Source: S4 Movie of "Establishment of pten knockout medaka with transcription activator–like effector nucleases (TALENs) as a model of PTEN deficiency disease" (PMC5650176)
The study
PTEN is a phosphatase that opposes PI3K-AKT signalling. Medaka fish have two PTEN genes, ptena and ptenb. The authors mutate both with TALENs, compare embryos of different genotypes, and test drugs that inhibit the PI3K-AKT pathway.

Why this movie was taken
It belongs to a set filming live embryos with and without drug. It shows one double-knockout embryo (ptena−/− ptenb−/−) given 15 μM of the PI3K inhibitor LY294002 for 48 h, beginning at 30 h post fertilization. Single panel, colour transmitted light, Keyence BZ-9000 microscope; there is no fluorescent marker, so colours are those of the embryo itself. The age at filming is not given in the caption. No clock, scale bar or labels are visible in the first and last frames; frame interval unknown. Many frames are repeats (about 62 distinct of 588).

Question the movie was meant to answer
What do the blood vessels and blood cells of a double-knockout embryo look like after this treatment, and is any movement visible?

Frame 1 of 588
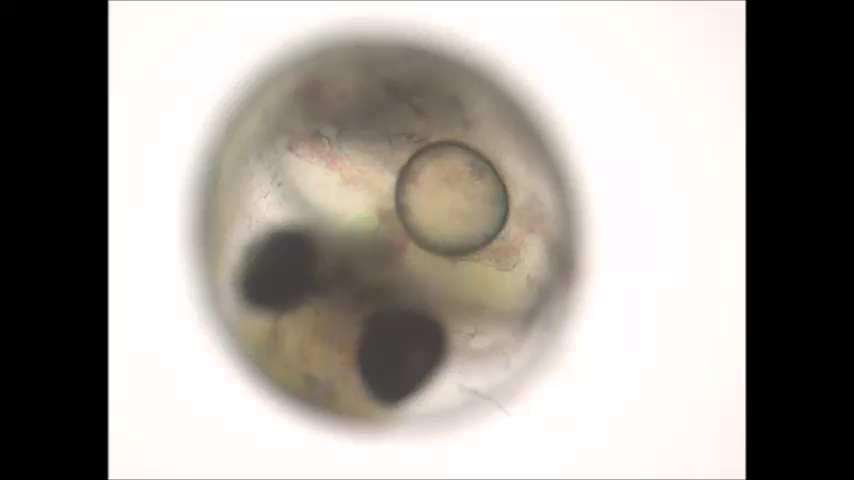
This is a living medaka embryo inside its chorion, with two heavily pigmented eyes, blurred head tissue between them, and a large yolk holding a single sharp-edged oil droplet. In a normal embryo of this stage, the heart drives red cells through the trunk and across the yolk in endothelium-lined vessels, before they return to the heart.

This embryo lacks both PTEN genes, so nothing from ptena or ptenb should convert PIP3 back to PIP2, and AKT signalling should run high. In zebrafish, loss of both pten genes raises AKT phosphorylation and causes excess vessel growth, which LY294002 suppresses [PMC3759335]. LY294002 blocks PI3K, which makes PIP3, and the treatment (30 to 78 h post fertilization) tests whether lowering PIP3 supply restores vessels and flow in medaka.

The embryo has made red cells: haemoglobin-tinted areas lie on both sides of the oil droplet, one of them a broad band leading from the far side of the yolk toward the droplet and head. That is where a Cuvierian duct, the wide vein returning blood over the yolk to the heart, could run. The ragged edges do not by themselves mean pooled blood, because yolk vessels in the untreated wild-type companion movie also look broad and ragged. One frame cannot show whether the heart beats or blood moves, nor what the drug changed.

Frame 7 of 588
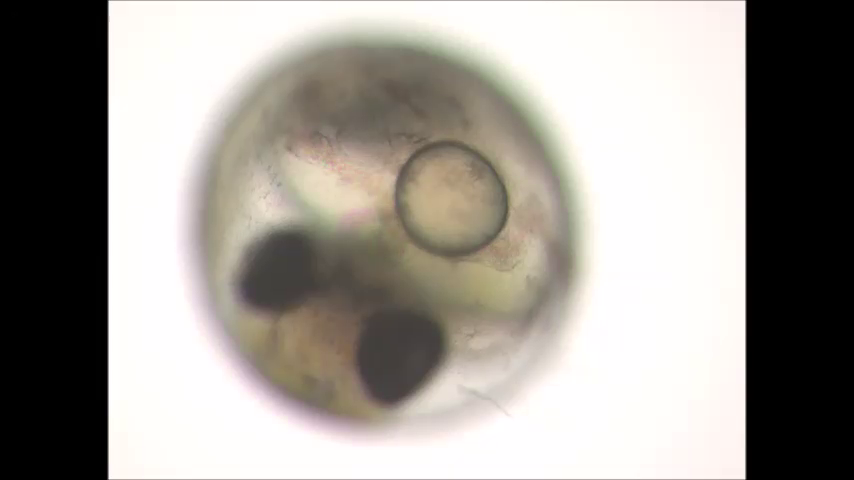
The presumed heart changes most in this interval: in the out-of-focus tissue between the head and the oil droplet, two neighbouring parts swap tints, one beside the droplet losing its reddish tint while the other gains one. The medaka heart lies between the embryo and the yolk [PMC3936829], and in the untreated wild-type companion movie the heart's parts change tint in this way, probably because they fill and empty between the camera's successive colour exposures. A filling and emptying heart is therefore a good candidate here. It cannot yet be called a beat, because one swap is not a cycle, these first images are coarse, and colour fringes around the chorion show that the egg moved too.

The haemoglobin-tinted areas on both sides of the droplet keep their outlines. This does not argue for stalled blood, since cells moving through a vessel of fixed shape would look the same in so few coarse images.

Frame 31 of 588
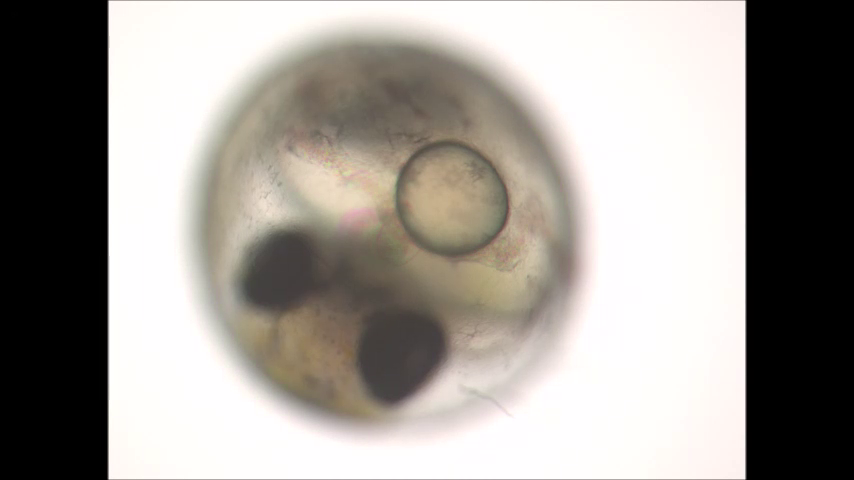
Red cells are probably moving within the blood-filled areas, which keep their places and ragged outlines. Fine colour-split speckle becomes visible on both sides of the oil droplet, while nearby pigment cells stay fixed. If this camera records its colours one after another, as the fringes suggest, cells that shift between exposures would leave such speckle. The images also sharpen over this interval, so the speckle's appearance does not mean that movement has just begun. No direction can be read yet, and jostling would look the same as flow.

The tinted spot between the head and the droplet persists and strengthens, next to a rounded, thin-outlined patch. Both fit the heart or its inflow vessel, but no repeating cycle is visible, so a beat remains unproven. The whole egg also moves, because fringes on the chorion change sides by the end, and this could produce part of the signal. No new vessel channels appear.

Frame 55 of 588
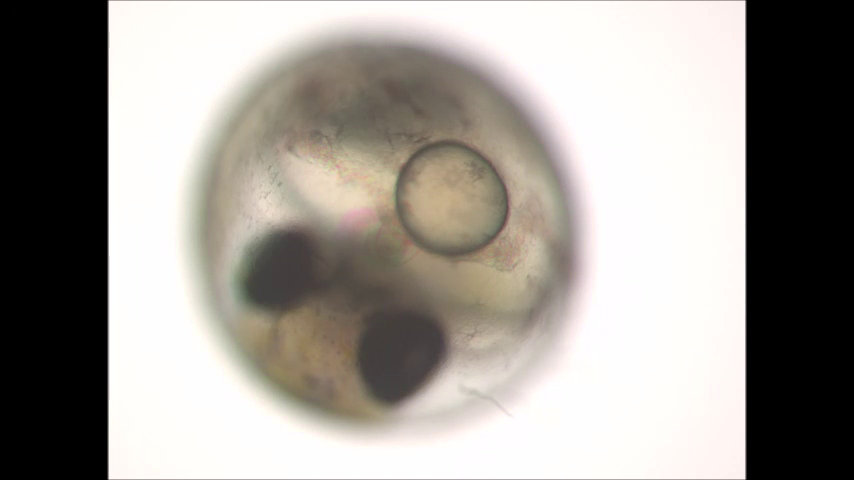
Red cells are probably streaming toward the heart along both blood paths on the yolk, rather than only jostling in place. Within single images, the speckle recorded in one colour repeats in another, displaced along the band toward the droplet and head. Across the droplet the speckle is displaced too, but the opposite way across the yolk, so both paths point to the presumed heart; a drifting egg would shift both alike. The order of the colour exposures, and hence the direction, is taken from the wild-type tail movie, where artery and vein run in known opposite directions. The shift is roughly a tenth of the oil droplet's diameter per exposure step, but without the exposure interval it gives no speed. Two such paths converging beside the head are probably the Cuvierian ducts.

The tinted spot and the thin-walled patch beside the droplet look nearly the same throughout, while fringes on the chorion and one eye grow later. The split edges therefore do not come simply from the egg's shift, but no contraction and refilling is visible. No vessel remodelling appears.

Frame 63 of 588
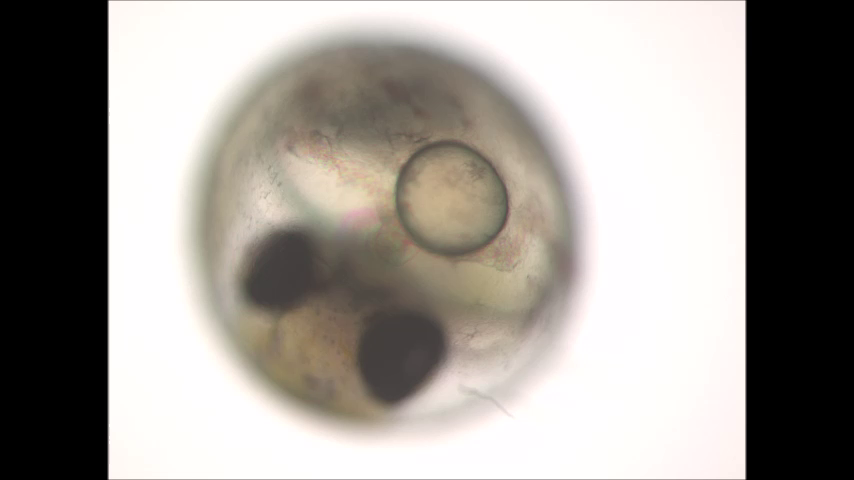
Red cells probably keep flowing toward the heart while the rest of the embryo settles. The fringes around the chorion and one eye weaken, so the whole egg moves less between colour exposures, yet the speckle on both sides of the droplet remains and its colour components are still displaced toward the presumed heart, most clearly on the side across the droplet. The ragged borders hold, so blood entering and leaving these paths probably balances, without visible filling or draining.

The region of the heart or its inflow vessel keeps its appearance. The tinted spot between the head and the oil droplet loses a little strength as the egg settles, so egg motion may add to it, and the thin-outlined patch beside it keeps the same split-colour edges. These edges outlast the larger egg shift, but their constancy means that neither a contraction and refilling nor a rate can be read. No drug effect can be judged from this embryo alone.

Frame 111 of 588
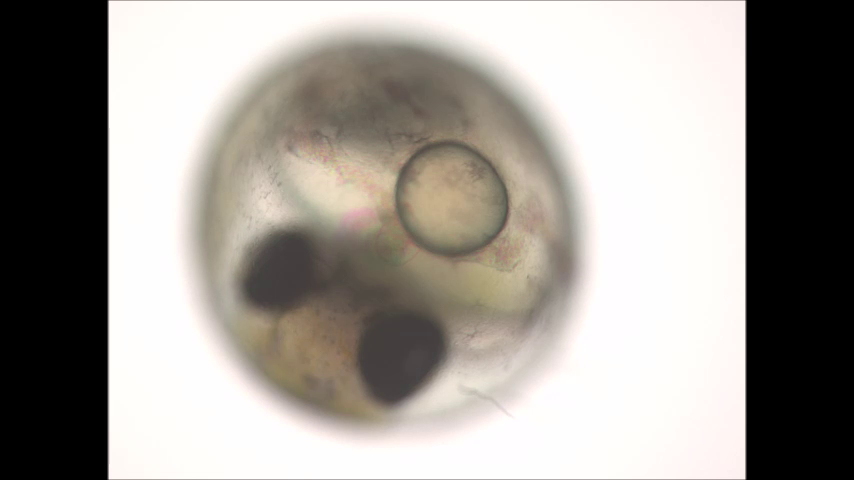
The heart or inflow region shows no completed contraction, and the embryo looks essentially unchanged over this interval. Between the head and the oil droplet, the rounded, thin-walled patch keeps the same split-colour edges from image to image. The tinted spot beside it is less informative than I suggested: it keeps nearly the same place and tint, whereas parts of the wild-type heart, filmed the same way, change tint strongly from image to image. The spot could be out-of-focus blood, a heart that changes little, or motion sampled repeatedly at a similar phase.

Red cells give firmer evidence of a working circulation. The speckle on both sides of the droplet persists within ragged borders that hold, and its colour components are still displaced toward the heart. Blood therefore probably keeps returning to the heart through paths whose content is steady, although the force driving it is not seen directly. No vessel remodelling is visible, which is unsurprising if the clip spans only a short time.

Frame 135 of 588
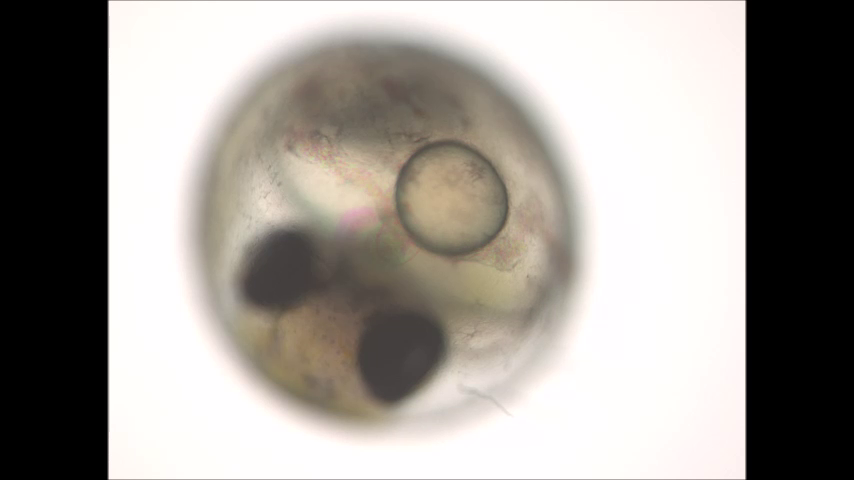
The embryo shows no new circulatory event in this interval, but the whole egg rocks slightly. Colour fringes appear on opposite sides of the chorion and along the eyes, then weaken by the end. A body twitch or the rhythmic contractions known from the medaka yolk surface could push it, but so could stage vibration, and no bending of the trunk is visible.

The presumed heart or inflow region gives no stronger evidence of beating. The thin-walled patch beside the oil droplet keeps almost the same split-colour edges before and during the rocking. The neighbouring tinted spot strengthens as the fringes peak and then weakens, so egg movement may contribute to it.

Red-cell speckle and ragged borders persist on both sides of the droplet. Its colour components are still displaced toward the heart on both sides, more clearly across the droplet, so blood probably keeps flowing without visible net filling or draining.

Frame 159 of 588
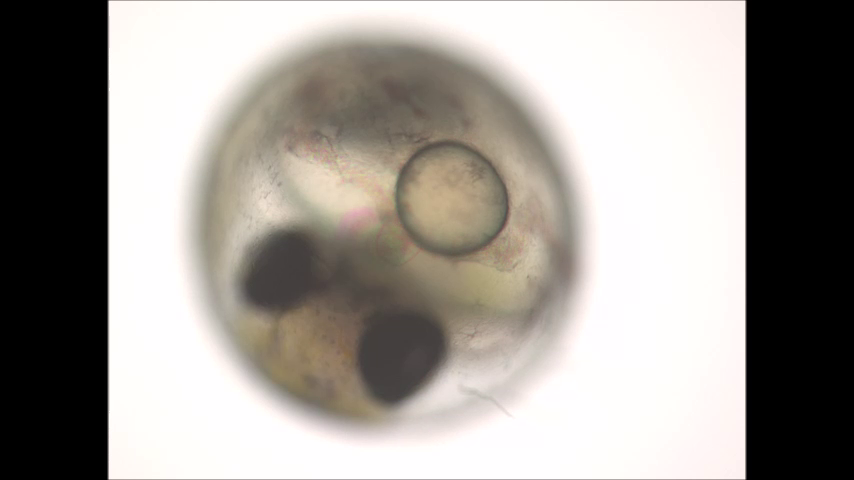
The thin-walled patch between the head and the oil droplet, presumably a heart chamber or inflow vessel, shows separately tinted, nested outlines: a smaller ring inside a wider arc. If the colours are exposed in turn, one wall caught at different radii would leave such a pattern, whereas a sideways shift of the egg would only displace equal outlines. However, the same outlines stand through the whole interval and were already there before it, so they do not show the wall changing size from image to image. They fit a chamber sampled repeatedly at a similar phase, or overlapping chamber walls, and neither beat rate nor pumping can be read.

The egg keeps rocking gently, since fringes on the chorion change sides once while the embryo stays in nearly the same place. Repeated yolk-surface contractions could do this, as could vibration. The neighbouring tinted spot varies only slightly. In the band the speckle is still displaced toward the heart, so red cells probably keep flowing there; across the droplet the shift is unclear in these few images. Borders show no net filling or draining.

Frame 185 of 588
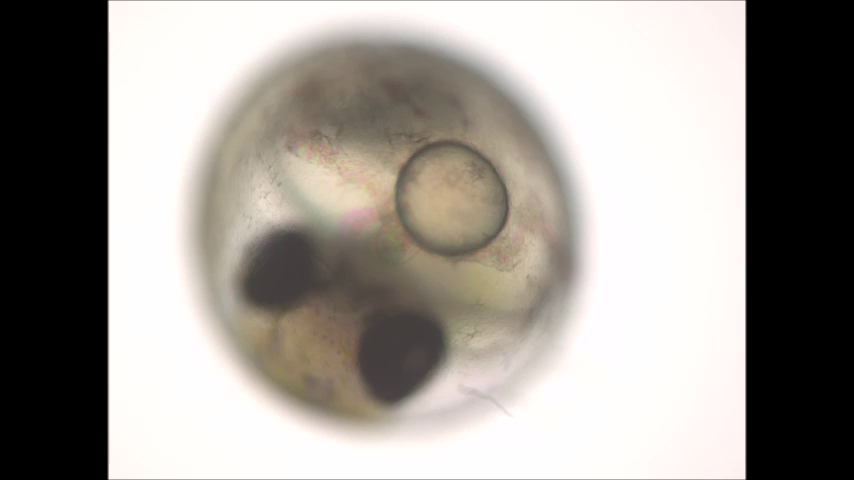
Red cells are probably flowing along the band between the far side of the yolk and the presumed heart or inflow region, toward the heart. Colour-split speckle runs along the band, little changed in strength, while the fine pigment cells beside it stay sharp, and its colour components are displaced along the band in one sense. Fringes on the chorion strengthen slightly and then fade to almost nothing, so rocking cannot be the main source. The speckle across the droplet is shifted toward the heart as well. The band therefore probably carries venous blood back to the heart, as a Cuvierian duct would, although no single cell can be followed.

The thin-walled patch keeps its separately tinted outlines with only slight variation. No ordered contraction and refilling is visible, so the nested outlines remain a hint of beating rather than proof. The tinted spot and the borders of the blood areas are essentially unchanged, with no visible net filling, draining or vessel remodelling.

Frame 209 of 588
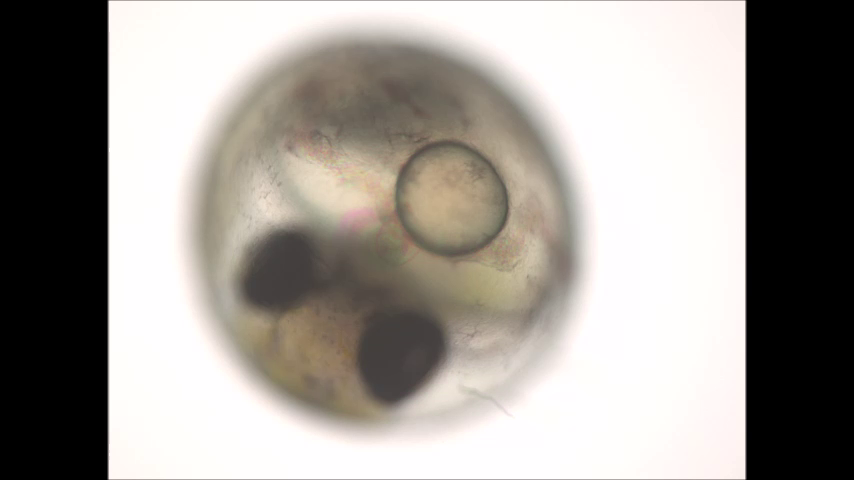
The presumed heart or inflow region shows no new event. The thin-walled patch beside the oil droplet keeps its small tinted ring inside a wider arc, much as before, while weak chorion fringes persist as the egg rocks slightly. Such constant outlines fit a chamber sampled at a similar phase, a chamber that moves little, or overlapping walls; they are not a followed beat.

Red cells probably also keep flowing along the band into this region. Speckle persists in the band while the egg is fairly quiet, and its colour components remain displaced toward the heart, as they do across the droplet. Rocking is thus unlikely to be its main cause. The blood areas neither fill nor drain visibly, so flow leaves their blood content about steady.

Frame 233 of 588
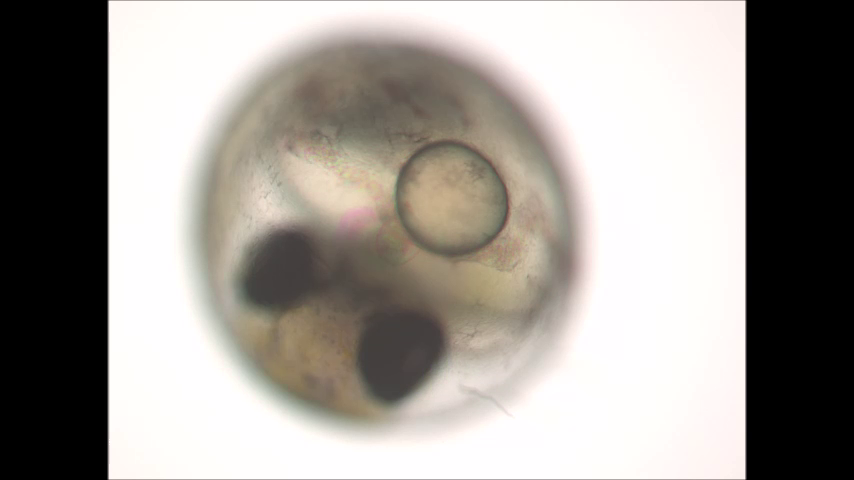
The embryo shows no new circulatory event, but the whole egg rocks again. Fringes on the chorion are weakest partway through, then return on the opposite sides from the start, while the droplet and eyes end almost where they began. The egg therefore swings about a fixed position, whether pushed by yolk-surface contractions or by vibration.

The thin-walled patch beside the droplet keeps the same split outlines through both directions of rocking, so rocking does not create them, but the outlines do not pass through a contraction and refilling. Across the droplet, the speckle is clearly displaced toward the heart, so red cells probably still flow there. In the band the speckle persists, but its shift is too faint in these few images to give a direction. The borders hold, with no visible net filling or draining.

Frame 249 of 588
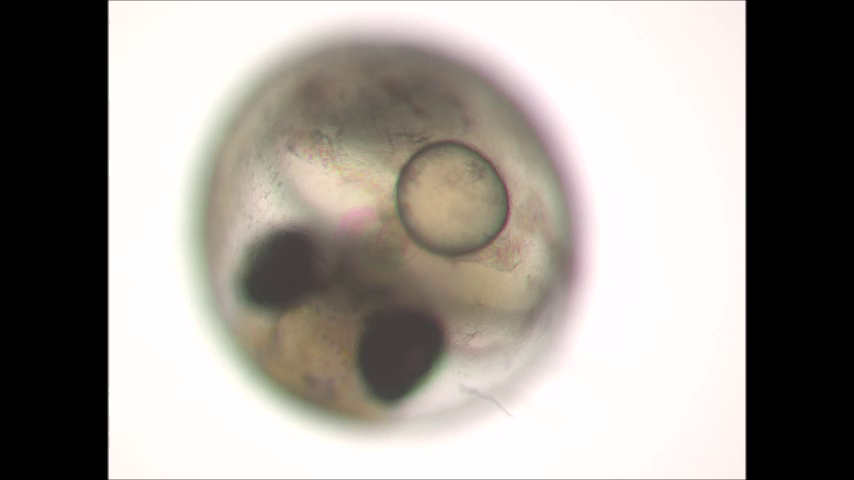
The egg keeps swinging the same way through this interval, and the embryo shows no new circulatory event. Chorion fringes strengthen steadily on the same sides and reach the eyes and the droplet rim by the end, yet the embryo hardly changes position. The movement is therefore small, and its source, whether yolk-surface contraction or vibration, remains unclear.

The presumed heart or inflow region keeps its main outlines. The thin-walled patch beside the droplet looks slightly more broken at the end, just as the egg's fringes peak, so growing egg motion is enough to explain the change and it gives no evidence of a beat. The neighbouring tinted spot stays put.

Speckle persists in the band from the far side of the yolk and is still displaced slightly toward the heart, so red cells probably still flow there. The borders of the blood areas hold, so blood content is about steady.

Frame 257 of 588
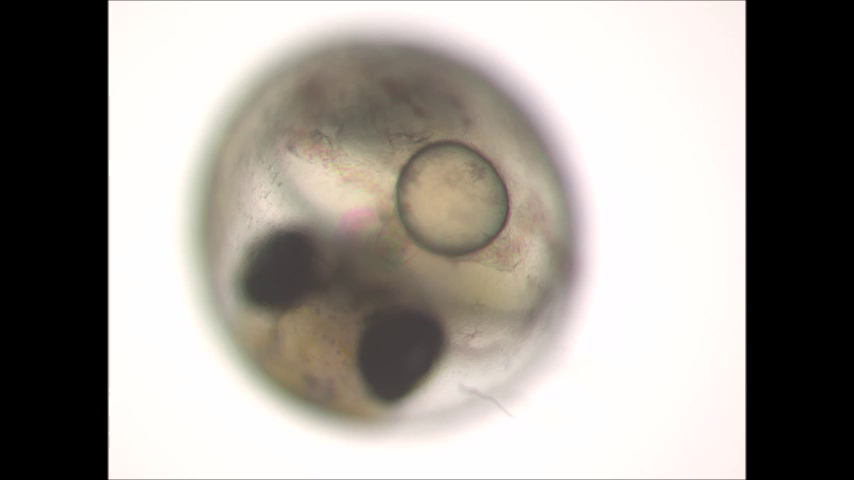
The embryo shows no new circulatory event as the egg begins to quieten. Chorion fringes fade but do not vanish, and the droplet and eyes stay in place. The presumed heart or inflow region looks almost the same: the thin-walled patch beside the droplet keeps its tinted curved edge, slightly clearer as the egg's motion drops. So small a change needs no beat to explain it, and beating remains undemonstrated.

Red cells give the firmer evidence of movement. Colour-split speckle in the band between the far side of the yolk and this region is at least as strong as before, and it persists across the droplet, although whole-egg movement has dropped. Cells therefore probably keep moving within these paths on their own, and the slight displacement of the speckle agrees with flow toward the heart, though so few images add little to the direction. The borders hold, so no net filling or draining is visible.

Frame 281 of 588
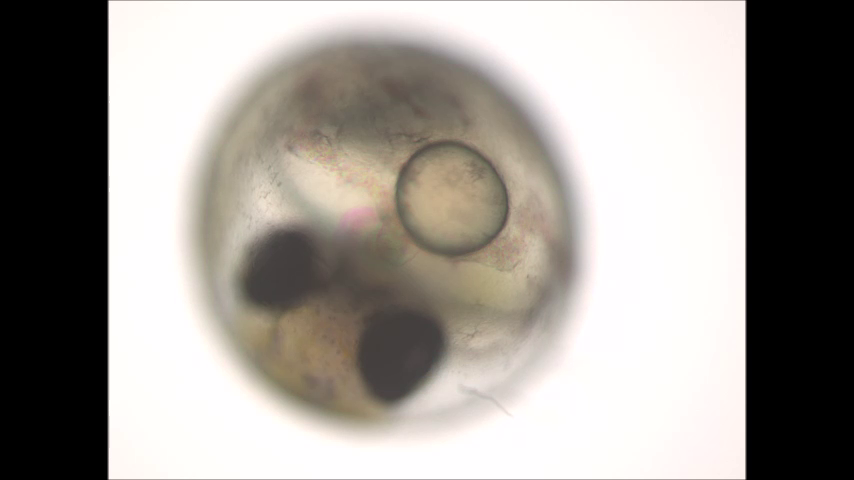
Red cells are probably moving within the band between the far side of the yolk and the presumed heart or inflow region. Chorion fringes almost vanish after staying strong at first, so the egg is nearly still by the end, yet the band keeps its dense colour-split speckle while nearby pigment cells stay sharp. Rocking therefore cannot be its main source. The displacement of the speckle is weak in these few images but still lies toward the heart on both sides of the droplet, which agrees with the earlier evidence of one-way flow.

The thin-walled patch beside the oil droplet keeps the same split-colour outlines as the egg quietens, so egg motion does not produce them. Their constancy gives no sign of contraction and refilling. The neighbouring tinted spot and the borders of the blood areas hold, with no visible net filling, draining or vessel remodelling.

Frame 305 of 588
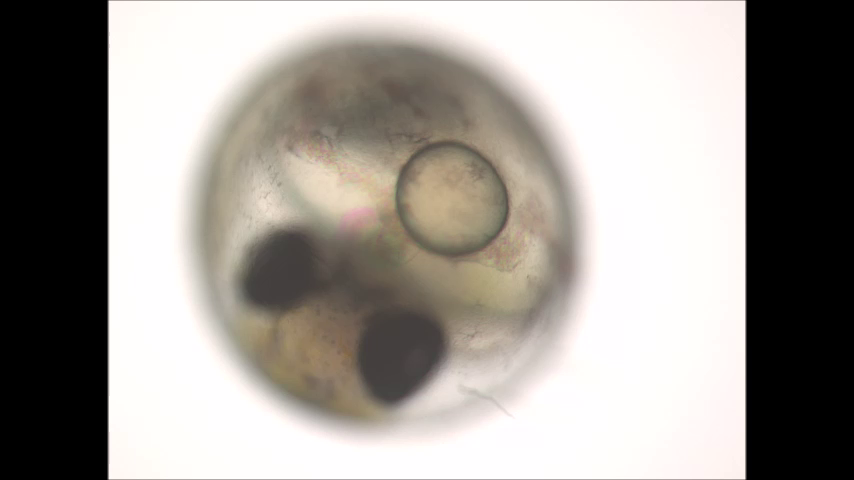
The presumed heart or inflow region changes slightly while the egg is nearly still. Chorion fringes stay weak, with the eyes and droplet fixed, yet the thin-walled patch beside the droplet loses some of its tinted arcs toward the end. So the patch can change without a matching shift of the egg, as a moving wall or moving blood would require. The change is small and single, however, and a slight shift in focus is not excluded; it forms no contraction and refilling. The neighbouring tinted spot keeps its tint with small variation.

Red-cell speckle persists in the band and across the droplet. Across the droplet it is clearly displaced toward the heart, so cells probably keep flowing that way; in the band no preferred direction stands out in these few images. The borders hold, so no net filling, draining or vessel remodelling is visible.

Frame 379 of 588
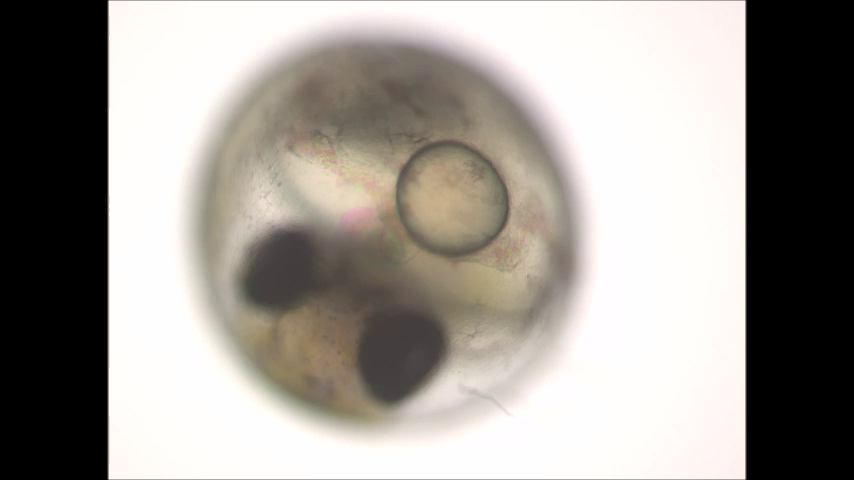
Red cells probably keep flowing toward the heart through a long quiet stretch, which is strong evidence that they move on their own. Chorion fringes stay weak throughout, strengthening only slightly at times, yet speckle persists in the band and across the droplet, and its colour components remain displaced toward the presumed heart on both sides. Borders hold, with no visible net filling, draining or vessel remodelling, so blood entering and leaving these paths probably balances.

The presumed heart or inflow region changes little over the same stretch. The thin-walled patch beside the droplet keeps its split-colour outlines, somewhat fainter than earlier, and the neighbouring spot keeps its tint. A freely sampled beating heart would be expected to look different from image to image, as in the wild type, so either it is caught near the same phase each time or it moves little. Steady flow toward it makes a working heart likely, but this stretch gives no contraction sequence, rate or proof of pumping.

